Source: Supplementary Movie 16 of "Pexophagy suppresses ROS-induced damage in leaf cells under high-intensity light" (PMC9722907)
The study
The authors use Arabidopsis thaliana plants, wild type and autophagy-deficient (atg) mutants, grown under normal or high-intensity light, and ask how leaf cells handle peroxisomes and whether autophagy is involved.

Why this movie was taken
It belongs to a pair (Movies 16 and 17) cited for a comparison of wild type with the atg7 mutant under high-intensity light (1000 µmol m−2 s−1, blue and red LED). This one is probably wild type, but the genotype and light condition are not labelled in the frames. Green is Venus-VAM3, a marker of the vacuolar membrane; magenta is RFP-PTS1, which marks peroxisomes. Single-panel confocal time-lapse of leaf mesophyll cells; 40 frames, 5 s apart by the printed clock (min:s), from 00:00 to 03:15. White arrows were added by the authors; their meaning is not given in the text available. The scale bar has no printed value (other movies of the paper use 10 µm).

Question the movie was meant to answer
How are the vacuolar membrane and the peroxisomes arranged relative to each other, and does this change over a few minutes?

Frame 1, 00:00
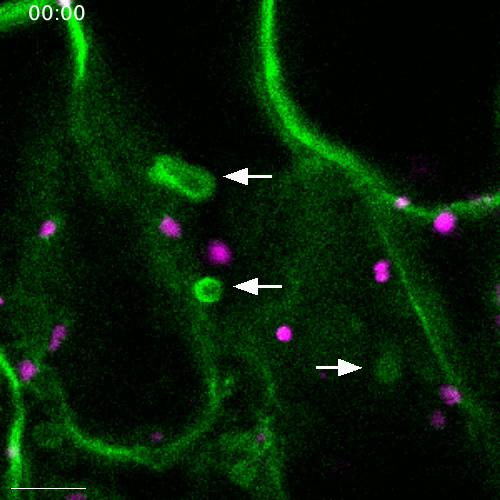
In these leaf mesophyll cells, a large central vacuole normally presses the cytoplasm, with its chloroplasts and peroxisomes, into a thin layer against the wall. Venus-VAM3, a SNARE of the vacuolar membrane (tonoplast), outlines that boundary; RFP-PTS1 is imported into the peroxisome matrix. Peroxisomes process photorespiratory glycolate, producing hydrogen peroxide that catalase removes. Intense light can raise this oxidative load, and damaged peroxisomes may be delivered to the vacuole by autophagy (pexophagy). The experiment asks whether the tonoplast merely lies beside peroxisomes or folds around them.

At the start, peroxisomes are mostly separate, rounded bodies, several of them against the tonoplast; one doublet could be a dividing peroxisome or two touching ones. The tonoplast is sharp where cut edge-on and hazy where probably grazed obliquely. It also forms closed profiles at the arrows: an elongated compartment, a small ring slightly wider than a peroxisome, and a faint disc, perhaps out of focus. None holds obvious RFP-PTS1 signal, so I see no enclosed peroxisome, although two lie close to the ring. These profiles could be intravacuolar bulbs, invaginations or strands in cross-section. One optical plane cannot separate these, and genotype and light remain unlabelled.

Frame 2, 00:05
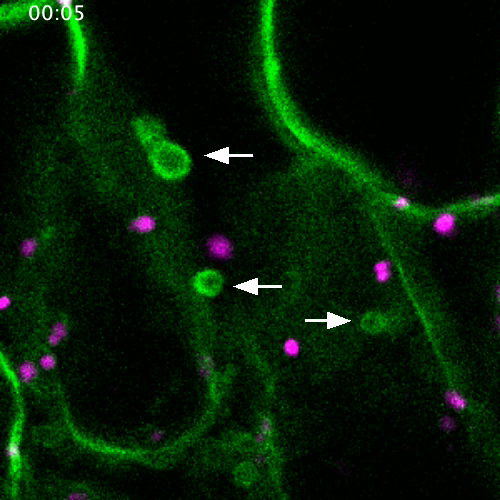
Within five seconds the tonoplast's small compartments move and change shape while the main vacuolar boundary stays put, so this is local membrane movement rather than sample drift. The elongated Venus-VAM3 profile has shifted and now appears as a round bulb with a narrower tail. The faint disc, if the arrow follows the same structure, has travelled several peroxisome diameters and now shows a rim with a hazy extension. Such mobility fits flexible bulbs or folds better than fixed strands in cross-section, although movement through the optical plane could also alter their outlines.

Some peroxisomes travel too, while the doublet and those against the main tonoplast hardly move. In plant cells, actin and myosin XI drive this kind of stop-and-go streaming, which probably carries the tonoplast structures as well. The small ring and its neighbouring peroxisome shift only slightly and remain separate. None of the arrowed profiles contains clear RFP-PTS1 signal, so their movement gives no evidence of peroxisome uptake.

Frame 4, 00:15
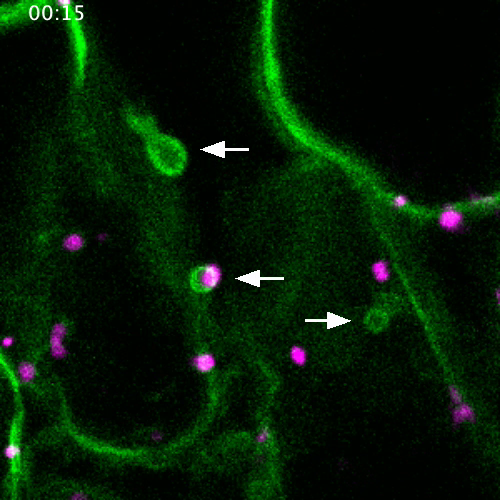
A peroxisome has come into contact with the small Venus-VAM3 ring, the first close encounter between an arrowed tonoplast profile and a peroxisome. It closes the gap over about five seconds and touches the rim at 00:10. By 00:15 half of its RFP-PTS1 area lies within the ring's outline and covers about 70% of the lumen in this plane. Uptake could look like this, but the ring stays closed and unchanged in size, and the peroxisome projects across the rim on one side. It may only be passing above or below the ring within the optical section. Uptake would require it to stay and move with the ring.

A second, unarrowed contact bears on the same question. On the membrane line below the ring a peroxisome enters the plane, and at 00:10 Venus-VAM3 curves around one side of it as an open cup. By 00:15 the cup has blurred into haze over the organelle. The tonoplast may be starting to wrap it, as in microautophagy, or merely moulding to a body pressed against it in thin cytoplasm.

The larger bulb keeps its tail while changing shape, and the third profile retains an extension toward the nearby membrane line. Both look more like flexible bulbs or folds, probably still attached to tonoplast, than free vesicles.

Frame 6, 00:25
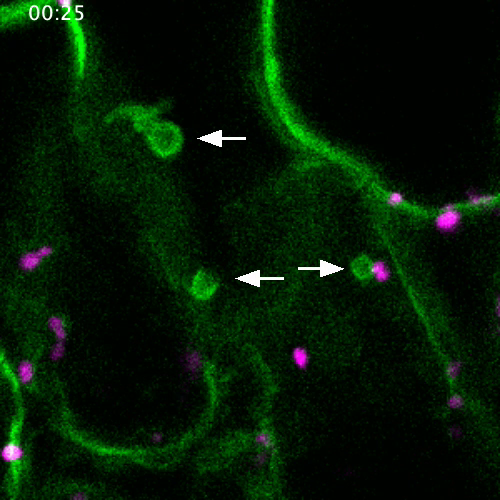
Neither the ring nor the cup keeps its peroxisome, which weakens the idea of uptake. By 00:20 what is probably the ring's former partner has slipped round to the other side, tapered, still touching, and wholly outside the lumen; by 00:25 it is gone from the plane. Departure by streaming is likelier than digestion, since breakdown within five seconds is implausible and RFP usually persists for a while in the vacuole. The peroxisome in the cup shows only a weak Venus-VAM3 arc at 00:20, and by 00:25 it is a faint body beside the membrane line, probably out of focus. That fold was therefore transient, with no sealed ring resolved.

The third profile now moves up to an almost stationary peroxisome doublet and abuts it by 00:25, again side by side rather than around it. Such encounters may be chance meetings in the same thin cytoplasm, or short-lived docking. The large bulb rounds up while its tail spreads into a branched fold, supporting a flexible membrane still continuous with more tonoplast.

Elsewhere, a small dim RFP-PTS1 body stands apart from a travelling peroxisome at 00:15, joins it by a thin neck at 00:20 and trails behind it at 00:25. A small peroxisome in tow fits this. So does a peroxule, a matrix-filled tubule of the kind that strong light induces within minutes in Arabidopsis (PMC4740372), if its neck was at first too faint to see.

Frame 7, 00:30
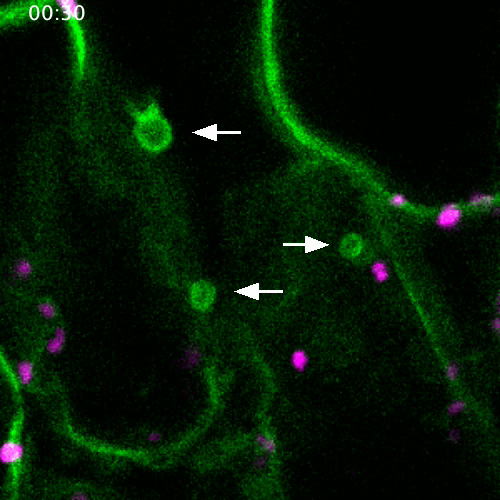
The second contact between an arrowed tonoplast profile and a peroxisome also breaks within five seconds, and this time it is the membrane that leaves. The third Venus-VAM3 profile moves more than its own width away, while the peroxisome doublet it touched stays almost exactly where it was. Engulfment, or a firm tether, should have carried them along together, so brief docking or a chance meeting is likelier. A faint membrane haze trails from the profile toward the doublet. It could be a stretched attachment or simply the profile's own tail, so a weak link is not excluded.

The large bulb keeps its size as its branched fold shrinks to two short points, perhaps because the fold retracted or tilted out of the optical plane. The small ring rounds up and shifts slightly, still without RFP-PTS1 inside.

The peroxisome that had the thin extension is probably the one now seen nearby as a single dimmer body. The extension may have retracted, separated or left focus, so the choice between peroxule and towed peroxisome stays open.

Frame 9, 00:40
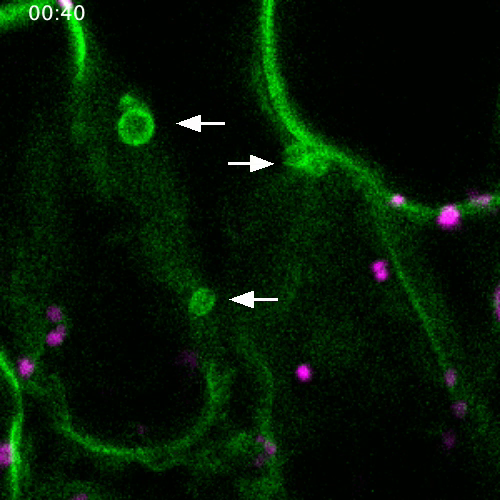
The most mobile tonoplast structure now leaves the peroxisomes altogether and ends up against the main tonoplast. The third Venus-VAM3 ring first moves toward that boundary and dims, probably tilting out of focus. Five seconds later the arrow marks a wider, brighter, lobed patch pressed against it. If this is the same structure, the ring may have been a bulb of the main tonoplast all along, sliding and refolding. A separate compartment docking there is also possible, perhaps leading to fusion, a process in which VAM3 acts as a SNARE, but no opening between the two is visible. The jump is large enough that a different fold could have entered the plane.

Its former partner peroxisome has stayed put, which further weakens the idea of a link between them. The large bulb keeps its size while its attached fold flattens into a cap, then compacts into a knob, so the earlier shrinkage was reversible reshaping or tilting rather than steady retraction. The small ring barely moves, and no arrowed profile holds RFP-PTS1 signal.

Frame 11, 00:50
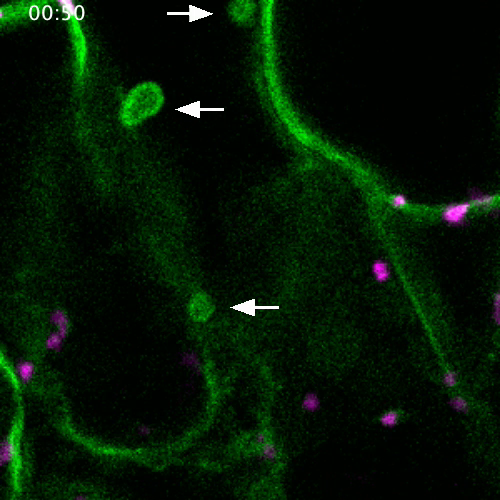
The mobile tonoplast structure does not stay docked on the main vacuolar boundary but travels along it, which argues against the completed fusion I raised earlier. By 00:45 the lobed patch has given way to two touching Venus-VAM3 rings farther along, so the patch was probably two small bulbs, or one folded bulb, seen obliquely. Five seconds later the arrow marks a single hazy disc about six peroxisome diameters away, still beside the boundary. If it is one of those rings, this fast run fits myosin-driven streaming in the cytoplasm lining the tonoplast; its partner has left the plane or the field.

The large bulb loses its knob and becomes an oval narrowing at the opposite end, either by rotating or by absorbing the fold into its surface. The small ring stays nearly in place, its rim blurring.

No arrowed profile carries RFP-PTS1. Some free peroxisomes shift or change brightness, while one on the boundary elongates along it, perhaps by stretching or overlap with a neighbour.

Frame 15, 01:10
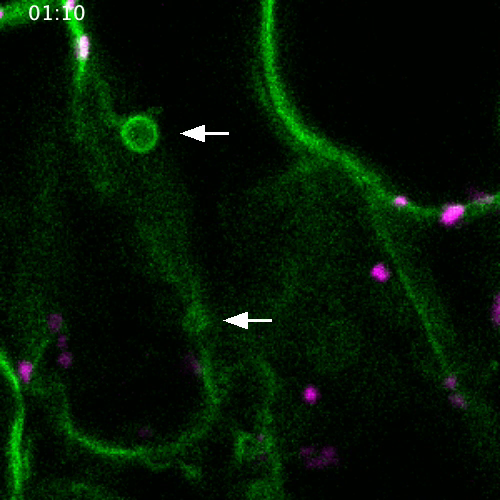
The large tonoplast bulb relaxes into a nearly perfect sphere, and faint membrane still seems to reach it. At 00:55 a side lobe reappears, so the fold had not been permanently absorbed; the bulb is then oval at 01:00 and round by 01:05. Rounding is what a flexible membrane around fluid does once pulling eases, though rotation could contribute. At 01:10 faint Venus-VAM3 wisps meet its rim, one from the direction of the main tonoplast, favouring a tethered bulb over a free vesicle. Its lumen holds no RFP-PTS1.

The small ring fades into a nearby membrane haze, having tilted, left focus or flattened; one plane cannot show fusion. The travelling disc is gone by 00:55, probably carried out of view.

A peroxisome slides along the main tonoplast, elongated and overlapping it: transport in the adjacent cytoplasm, without visible wrapping. At 00:55 a short Venus-VAM3 strand extends from another, elongated peroxisome and is gone five seconds later, perhaps membrane drawn out by a moving organelle, and again not a ring around it. Elsewhere three dim peroxisomes, already touching in an arc at 00:50, straighten into a beaded row by 01:00. Neighbours rearranging is the simplest reading, although a dividing chain is not excluded.

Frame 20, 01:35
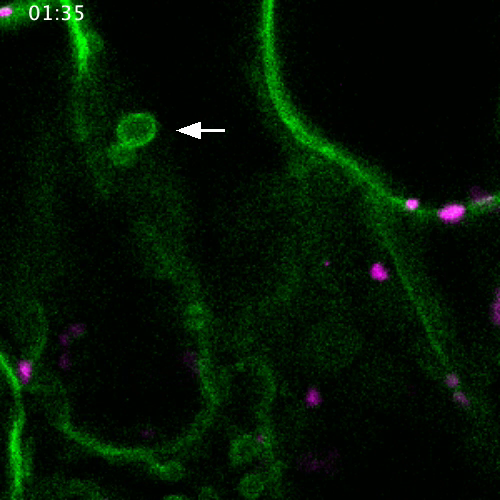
The tonoplast keeps remodelling its bulbs reversibly, without taking up peroxisomes. The large bulb stays round for about ten seconds, then draws out on one side, becoming an oval with a distinct Venus-VAM3 lobe by 01:35. Its roundness was therefore temporary. The lobe's return near the rim suggests a flexible sheet still attached to it, pulled by streaming or turning through the plane.

The small ring did not dissolve into haze, as I suggested: it persists as a faint disc on the membrane line, even after its arrow disappears.

A peroxisome slides along the main tonoplast, dims and leaves view by 01:20. A small bulb swells beside that stretch at 01:30, but it appears too late and carries no visible RFP-PTS1, so uptake is unsupported. Near the lower folds, a dim peroxisome stays at one ring's edge throughout, a longer contact than the earlier ones but still beside the membrane. The three dim peroxisomes rearrange yet stay clustered, so separation is not shown.

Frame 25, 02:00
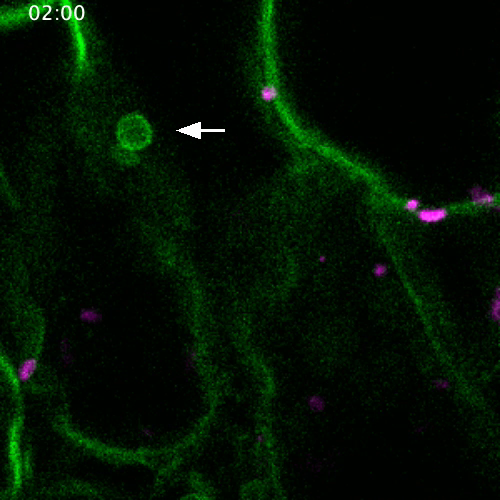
Cytoplasmic streaming now sends a burst of peroxisomes through the field, and the long-stationary doublet comes apart. A pair appears at the bend of the main tonoplast at 01:40 and is gone five seconds later. At 01:50 a bright peroxisome sits there, while a long bright body lies beside the doublet's site. The doublet itself is now two small bodies of nearly equal RFP-PTS1 signal, together about 92% of its signal five seconds before. By 01:55 only one is left, still in place. One half was probably carried off by streaming, either after late fission or because two touching peroxisomes parted.

Also by 01:55 a string of bodies lies farther up the boundary, leaving one round peroxisome by 02:00. Identities cannot be followed at this interval, and the string could be a chain, or one fast peroxisome distorted by line scanning. Such speed suggests actin-myosin transport. A larger peroxisome on the boundary instead creeps toward its fixed neighbour and flattens along the membrane, without a Venus-VAM3 fold around it.

The large bulb rounds up again as its lobe dims to a cap, another reversible cycle. Among the lower folds, the ring fades from view while the faint peroxisome at its edge stays, so that longer contact was not uptake either.

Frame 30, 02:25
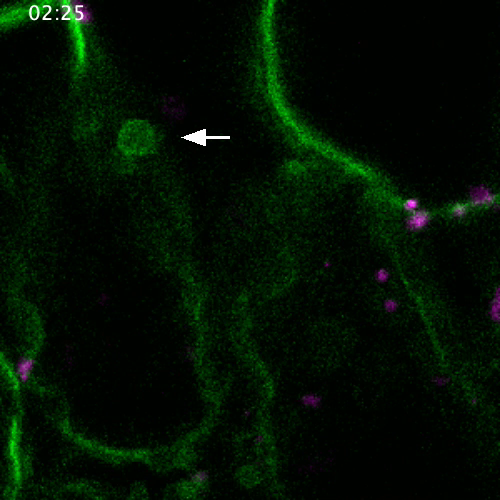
The tonoplast sends another short-lived small bulb along a membrane line below the large bulb, and a peroxisome reaches its path only after the ring has gone. Venus-VAM3 brightens there at 02:05, becomes a disc at 02:10 and a sharp ring at 02:15, empty of RFP-PTS1, having moved more than a peroxisome's diameter along the line since the patch first appeared. At 02:20 the ring is lost and a brighter haze lies farther along the same line, perhaps the same bulb moving out of focus. A small peroxisome now sits just behind it; five seconds later that too has left. The order argues against uptake: probably both were carried in the same streaming cytoplasm. Whether the ring inflated as it moved or came into the plane is unresolved.

The large bulb's lobe returns and its base flattens into a dome, then it blurs into a smaller hazy disc, probably because the plane now grazes its surface.

The peroxisome I described as flattening along the boundary rounds up by 02:05, so that shape was transient; it then settles against its neighbour. Among the lower folds, a pale peroxisome touches a membrane patch from 02:15, without visible enclosure.

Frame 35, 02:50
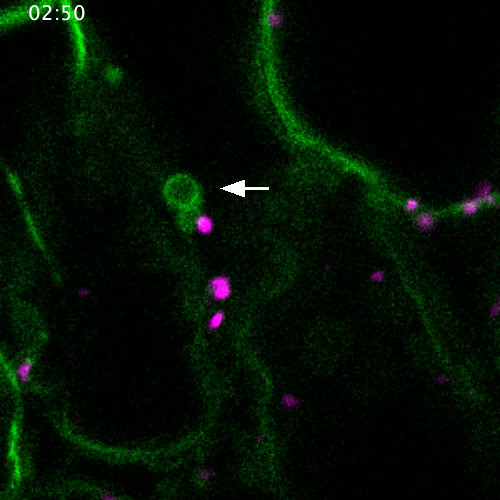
The large tonoplast bulb breaks from its anchored position and carries its lobe up to a peroxisome. It stays nearly still until 02:40, then travels almost two of its own diameters by 02:50, faster in the second step. Bulb and lobe move as one, so they are probably continuous membrane pulled along by streaming. The sharp Venus-VAM3 rim returns at nearly the previous size, supporting my view that the hazy disc was a grazing section.

The peroxisome entered beside the bulb at 02:30, then slowed to a creep, so the membrane did most of the closing. By 02:50 it touches the lobe's outside, slightly overlapping it: contact without visible enclosure.

A bright two-lobed RFP-PTS1 body below becomes two separate peroxisomes within five seconds, through late fission or parting of neighbours. Elsewhere, a peroxisome runs at the tip of a lengthening tonoplast line that persists after it moves on, perhaps a cytoplasmic strand serving as its track, or one pulled out as it moves.

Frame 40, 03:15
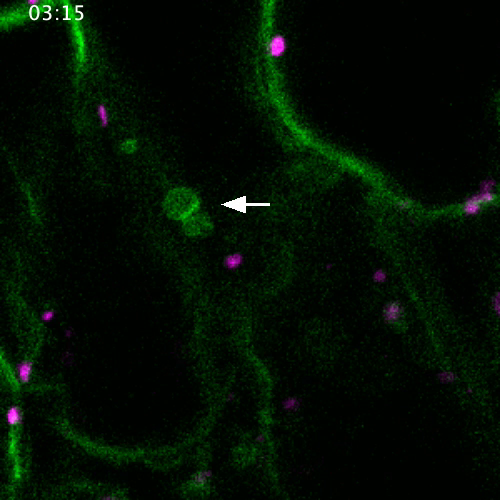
The longest contact between the large tonoplast bulb and a peroxisome ends in separation. The peroxisome stays at the lobe's tip through 02:55, stretches away from it at 03:00 and has left by 03:05, as expected if streaming pulls it off a weak contact. The small peroxisome then visible farther away may be the same one.

The bulb barely travels, but its lobe rounds up and swings partway around it. Venus-VAM3 is brightest where they meet, suggesting two membranes pressed together; my "continuous membrane" may therefore be two adhering compartments. In docked yeast vacuoles, fusion proteins gather at the rim of the contact (PMC7349313), whereas here the whole flat border is bright, so membrane overlap explains it more simply; no fusion appears. A smaller bulb pauses, then moves toward them from 03:05, empty of RFP-PTS1.

The peroxisome pair on the main tonoplast fades, while another slides in along it by 02:55 and then drifts back, still beside the membrane. At 03:15 a dim peroxisome and a patch of Venus-VAM3 haze appear at the same spot within five seconds, overlapping but without a resolved enclosing ring. They may have arrived together or crossed in this plane, and the movie ends before that can be told. Over 195 seconds, tonoplast and peroxisomes rearrange constantly, with contacts that mostly last seconds and no demonstrated uptake in this plane.

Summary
In these leaf mesophyll cells, the tonoplast works as a mobile, foldable surface, while peroxisomes move or dwell in the thin cytoplasm around it. Venus-VAM3 shows a main boundary that held its course for 195 seconds and small bulbs that reshaped within 5–10 seconds. The large bulb gained a branched fold by 00:25, became oval at 00:50, rounded by 01:05 and again at 02:00, then travelled almost two of its diameters at 02:45–02:50 and ended pressed against a second compartment at 03:15. The small ring met a peroxisome at 00:10, overlapped it at 00:15 and lost it by 00:25. At 00:10 another membrane fold cupped a peroxisome and released it within about 15 seconds. The third profile abutted a peroxisome doublet at 00:25, left it by 00:30 and later ran along the main boundary. Another peroxisome touched the large bulb's lobe at 02:50 and had gone by 03:05. Actin and myosin XI probably drive this movement, as in other plant cells, although neither was labelled.

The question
The movie answers it partly. Peroxisomes lie beside the tonoplast or free of it, and the arrangement changes within seconds, whereas some stay along the main boundary much longer. The large bulb's lumen shows no RFP-PTS1 at any time point. The small ring overlaps a peroxisome once, at 00:15, and that peroxisome is outside it five seconds later. The contrast with Movie 17 of the pair helps: there a cluster of tonoplast compartments keeps RFP-PTS1 within it in all ten frames, over 45 seconds. Nothing here shows such lasting association inside a bulb, so no engulfment is demonstrated. The overlap at 03:15 remains ambiguous. One plane cannot exclude wrapping above or below, 195 seconds may be too short, and Venus-VAM3 loses more than half its brightness, making late thin folds harder to see. With genotype and light unlabelled, the movie alone cannot show what autophagy contributes.

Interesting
First, the large bulb's rim is about 1.7–2.0 times as bright as a thin oblique tonoplast line, though only about as bright as the main boundary, which may contain the tonoplasts of two adjoining cells. In other work, intravacuolar bulbs are layered tonoplast, 2–3.5 times brighter than the single membrane, and can hold organelles between their folds (PMC4411111). The match is suggestive only. If it is right, a peroxisome inside a bulb would not yet be in the vacuole. Fast z-stacks with a vacuole-lumen dye would test this.

Second, the cup at 00:10 is the clearest sign of tonoplast bending around a peroxisome. I am confident of the curved membrane, not of its meaning: an abandoned engulfment or passive moulding both fit. Imaging it with an ATG marker, in wild type and atg7, would help separate them.

Third, a peroxisome doublet near the oblique line stays fixed until 01:45, parts into two nearly equal bodies at 01:50, and leaves one in place to 03:15. Fission and the parting of touching neighbours are both possible. The remaining one could be tethered to a chloroplast or lie outside the streaming lanes. A peroxisomal membrane marker, chlorophyll imaging and a DRP3 fission mutant would help distinguish these.

